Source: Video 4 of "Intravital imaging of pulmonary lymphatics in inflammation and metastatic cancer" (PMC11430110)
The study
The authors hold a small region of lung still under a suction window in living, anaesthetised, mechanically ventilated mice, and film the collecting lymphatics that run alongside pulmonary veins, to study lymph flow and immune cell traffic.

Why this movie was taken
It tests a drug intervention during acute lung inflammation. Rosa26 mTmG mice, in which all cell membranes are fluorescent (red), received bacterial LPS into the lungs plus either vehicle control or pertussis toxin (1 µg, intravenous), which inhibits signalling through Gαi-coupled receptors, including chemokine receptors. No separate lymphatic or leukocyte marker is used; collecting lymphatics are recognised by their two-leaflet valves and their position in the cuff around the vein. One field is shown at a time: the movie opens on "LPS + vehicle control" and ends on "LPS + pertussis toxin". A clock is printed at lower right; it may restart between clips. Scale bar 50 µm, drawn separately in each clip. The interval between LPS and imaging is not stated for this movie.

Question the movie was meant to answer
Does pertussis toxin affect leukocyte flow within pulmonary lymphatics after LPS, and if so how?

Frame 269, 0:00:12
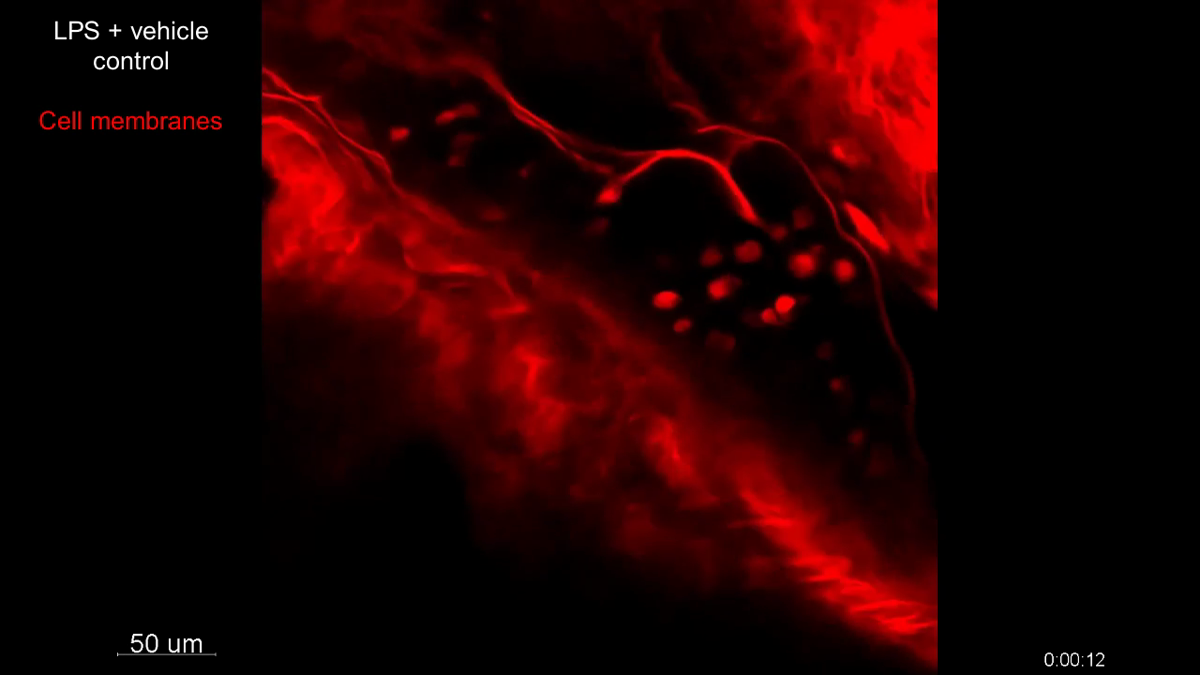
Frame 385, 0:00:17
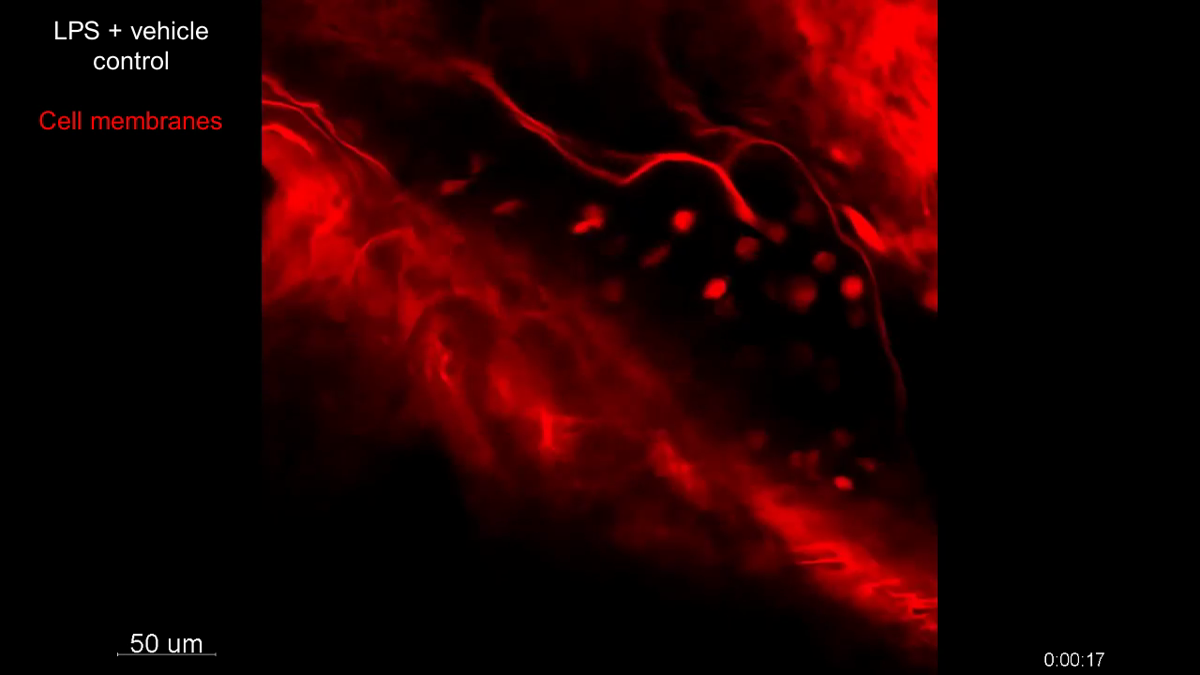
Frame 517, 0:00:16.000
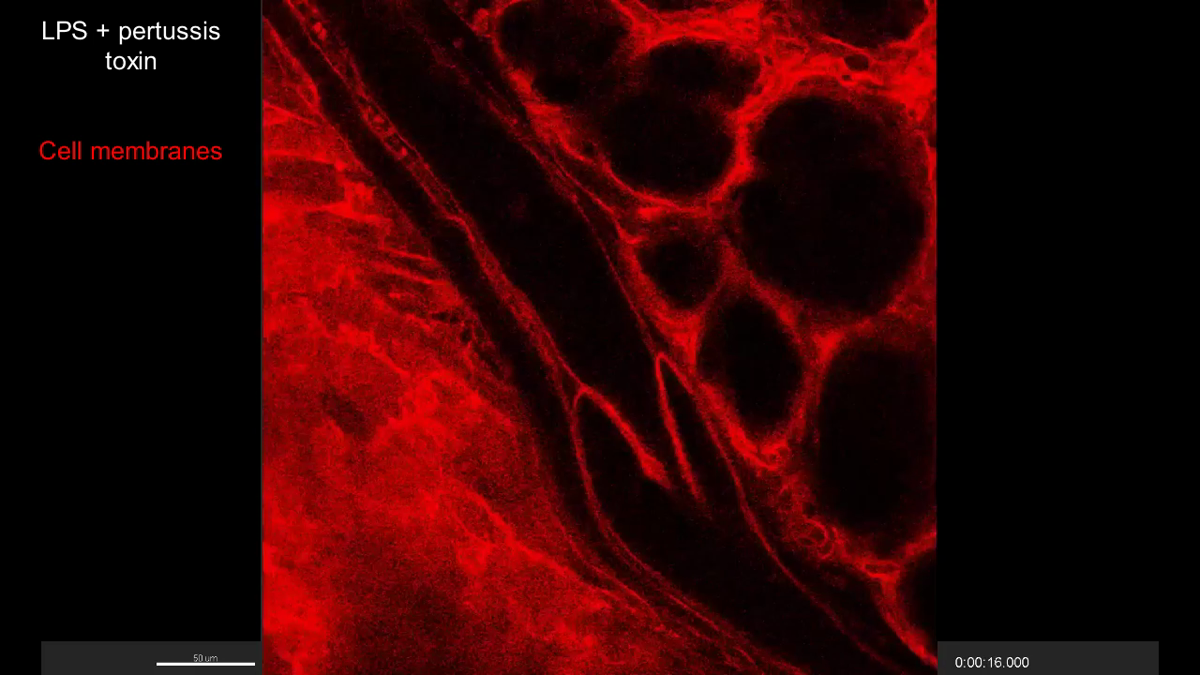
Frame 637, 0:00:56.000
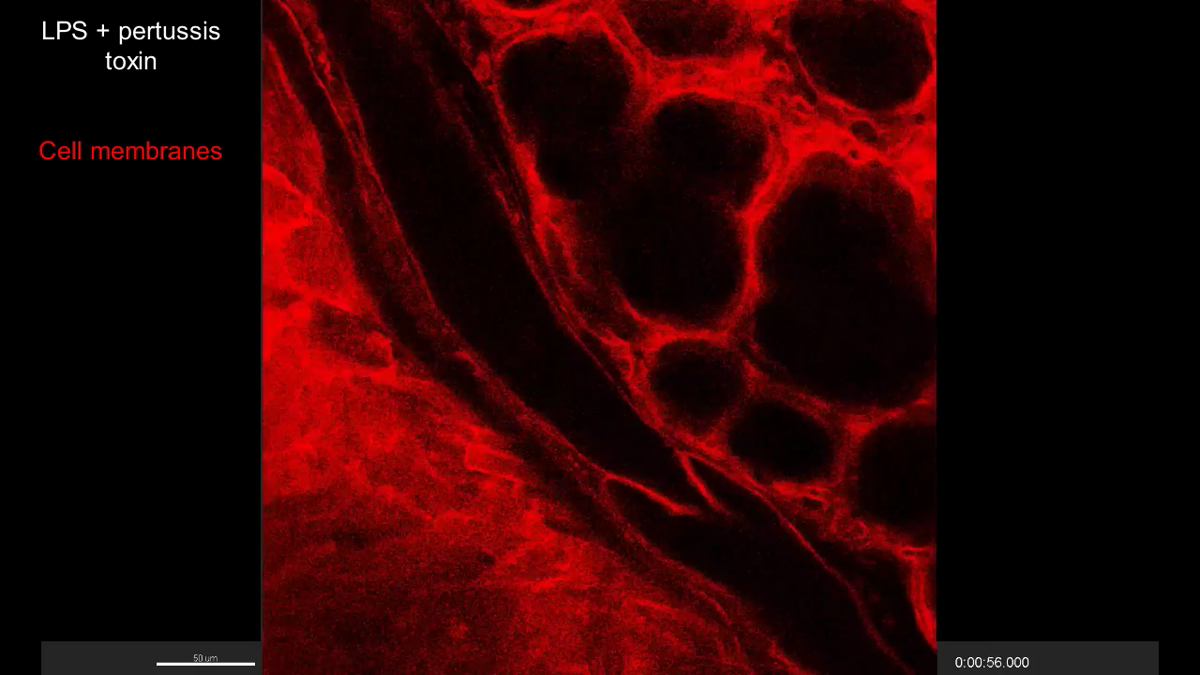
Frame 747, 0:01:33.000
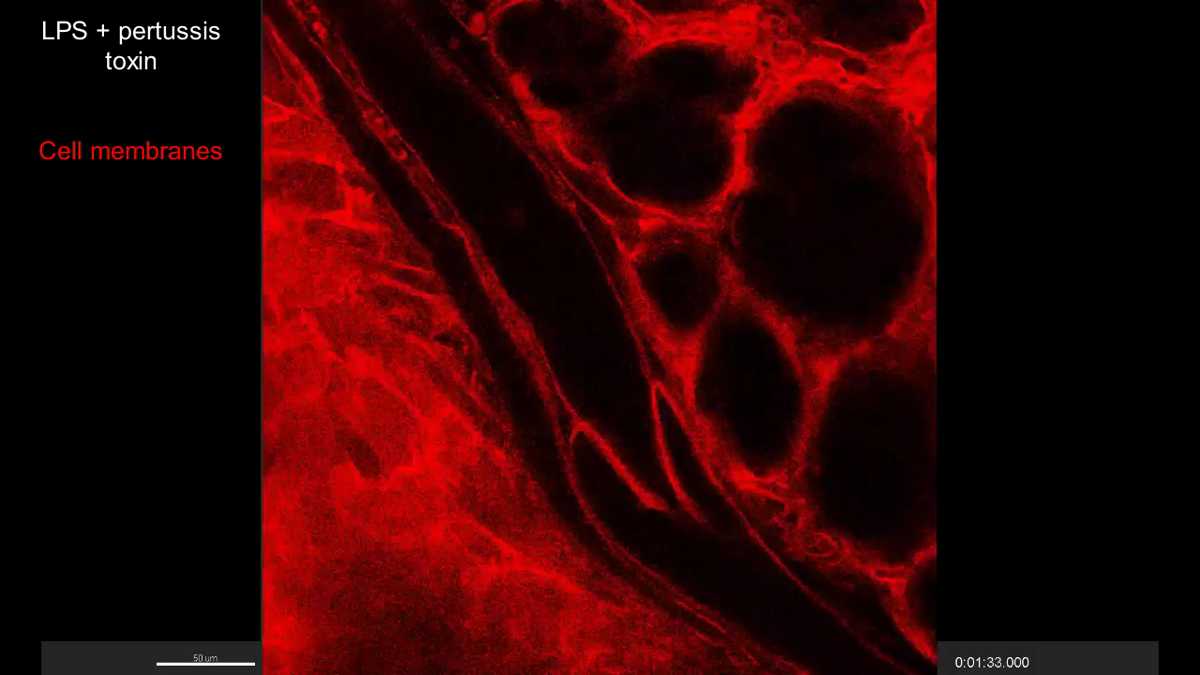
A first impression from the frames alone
Alveoli beside the toxin-treated lymphatic also look free of leukocytes, with no obvious pile-up outside the vessel. Seen: the alveoli in focus have dark lumens and fairly clean septa throughout, and no crowd of 10 µm rounded cells lies along the lymphatic wall. Known: LPS in the airways usually draws leukocytes into alveoli, and pertussis toxin can inhibit Gαi-dependent recruitment from blood. Inference: if the toxin blocked only entry into lymph, leukocytes might be expected to remain in air spaces or in the cuff. Their apparent absence tilts the reading toward less recruitment, a weaker or later LPS response in this region, or poor contrast. The control field shows no clear alveoli, so there is no matched comparison.

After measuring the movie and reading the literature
Empty-looking alveoli cannot show what toxin did
Air spaces beside the one toxin-treated lung lymphatic filmed look dark, but air spaces also look mostly dark in six inflamed fields without toxin, including two whose surrounding tissue contains many labelled neutrophils, so this view cannot tell whether the toxin reduced leukocyte recruitment.

What could not be tested comes first. Nothing in this movie measures recruitment: there is no leukocyte label and no lavage or tissue count, and I made no noise-matched comparison of alveolar cells between treatments.

What is seen. In the single toxin field, 94 distinct images, alveoli are dark: three alveolar-side detections passed threshold, and none of six inspected crops is a clear cell in an air space. The detector does find lymph leukocytes in the isotype clip, and it recovered 24 of 24 synthetic cells at one fifth of tissue brightness, but only 15 of 24 at one tenth. Dim or wall-flattened cells would escape. No crowd lines the lymphatic, yet the cuff is not empty: a pair of bright bodies and several rounded or ring-like profiles recur, of unknown identity.

Does this point to reduced recruitment? I think not. By eye, alveoli are mostly dark in six of six toxin-free LPS fields inspected: Video 6 isotype, Video 2, two Video 1 clips and two printed vehicle stills in Fig. 4A. The uninflamed control in Fig. 3A is dark too. In Video 1, labelled neutrophils populate cuff and septa, while 2 of 739 pooled detections from 45 frames of two fields were centred in an enclosed lumen. These are repeat detections, and the lumen mask covered less area than the count, so the 2 is a lower bound.

Measurements against me. The detector scored alveolar-side spots about 33 times more often per area in isotype and Video 2 (0.43 and 0.42 per 10,000 um2) than in the toxin clip (0.013). The rejected first detector pointed the same way. Of the twelve strongest toxin-free crops, none is a clear leukocyte: most look like noise or septum, four are one streak in one alveolus, and two are blurred round bodies near the vessel border. Small inclusions appear in some toxin-free alveoli. The clips differ in noise and scale, so I cannot say whether a real difference hides there, and I lower my confidence to about 70%. Red visibility of Video 1 neutrophils (1.08 times surround) is confounded, because Cre removes their red label.

Prior work. Toxin reduces early airway neutrophils in infection models, so reduced recruitment is plausible in these mice. The published version checked lavage cells for navarixin; I saw no equivalent for toxin. Recruitment and exit therefore remain unseparated, a limit of the design rather than a finding in these pixels.

Verdict: the dark alveoli are real in this one field and already printed for both arms in Fig. 4A. The cause is untested, and the inference of reduced recruitment is unsupported, not disproved. Lavage and digested-lung counts beside lymph counts would decide it.

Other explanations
(a) Toxin reduced leukocyte recruitment. Not tested here, not excluded. Plausible from infection models with airway or bacterial toxin (PMC3080395; PMC2738961). The higher detector counts in the two toxin-free clips would fit it if they were cells, which the crops do not show (0 of 12 clear). That this clip is real evidence for it: about 12%. 
(b) Weaker, patchy or earlier LPS response in this one field. Not excluded: the passages read do not state the Fig. 4 imaging time, and Fig. 3B shows little lymph cell flow at 0, 1 and 6 h. About 10%. 
(c) Exit only is blocked and cells wait outside. No crowd like the MHC-II+ accumulation in Ccr7-/- sections (Fig. 4C) is seen, weak evidence against a large pile-up in this plane. But without a leukocyte label, and with a few unidentified bodies in the cuff, a modest accumulation is not excluded. About 20%. 
(d) Low contrast or focus. Partly rejected: 24/24 synthetic cells recovered at 0.2 x tissue brightness, but only 15/24 at 0.1 x.
These are not mutually exclusive.

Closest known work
Nearest: PMC11837973 (opened, passages), the published version. Same toxin lymph-flow claim; adds navarixin given 18 h after LPS, where lymph flow fell but BAL cells and protein did not change. That is the recruitment-versus-exit control; no toxin equivalent was in the passages seen. 
PMC3080395 (opened, passages): intranasal PT cut early BAL neutrophils by >1 log in influenza-infected mice; different route and stimulus. 
PMC2738961 (opened, passages): PT inhibits airway neutrophil recruitment at 1-2 days in B. pertussis infection, reversed by day 4. 
PMC11430110 (opened, the source). 
Left as new: nothing established. The only remaining point is an unanswered question, whether i.v. toxin lowered recruitment in these mice; five searches returned no paper with i.v. PT plus airway LPS and airspace counts.

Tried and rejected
Dark-lumen island detector: picked up septal fragments in all clips and also counted more islands in isotype alveoli (3.175 per 1e4 um2 at threshold 60) than toxin alveoli (0.623 at 40); not used because it is threshold- and noise-dependent, though its direction also goes against 'equally dark'. First script returned nothing. Phase-matched average blurred by breathing. Cross-movie rates are reported but not interpreted, since noise, scale and scan speed differ. The movie's own vehicle clip has no clear in-focus alveoli.

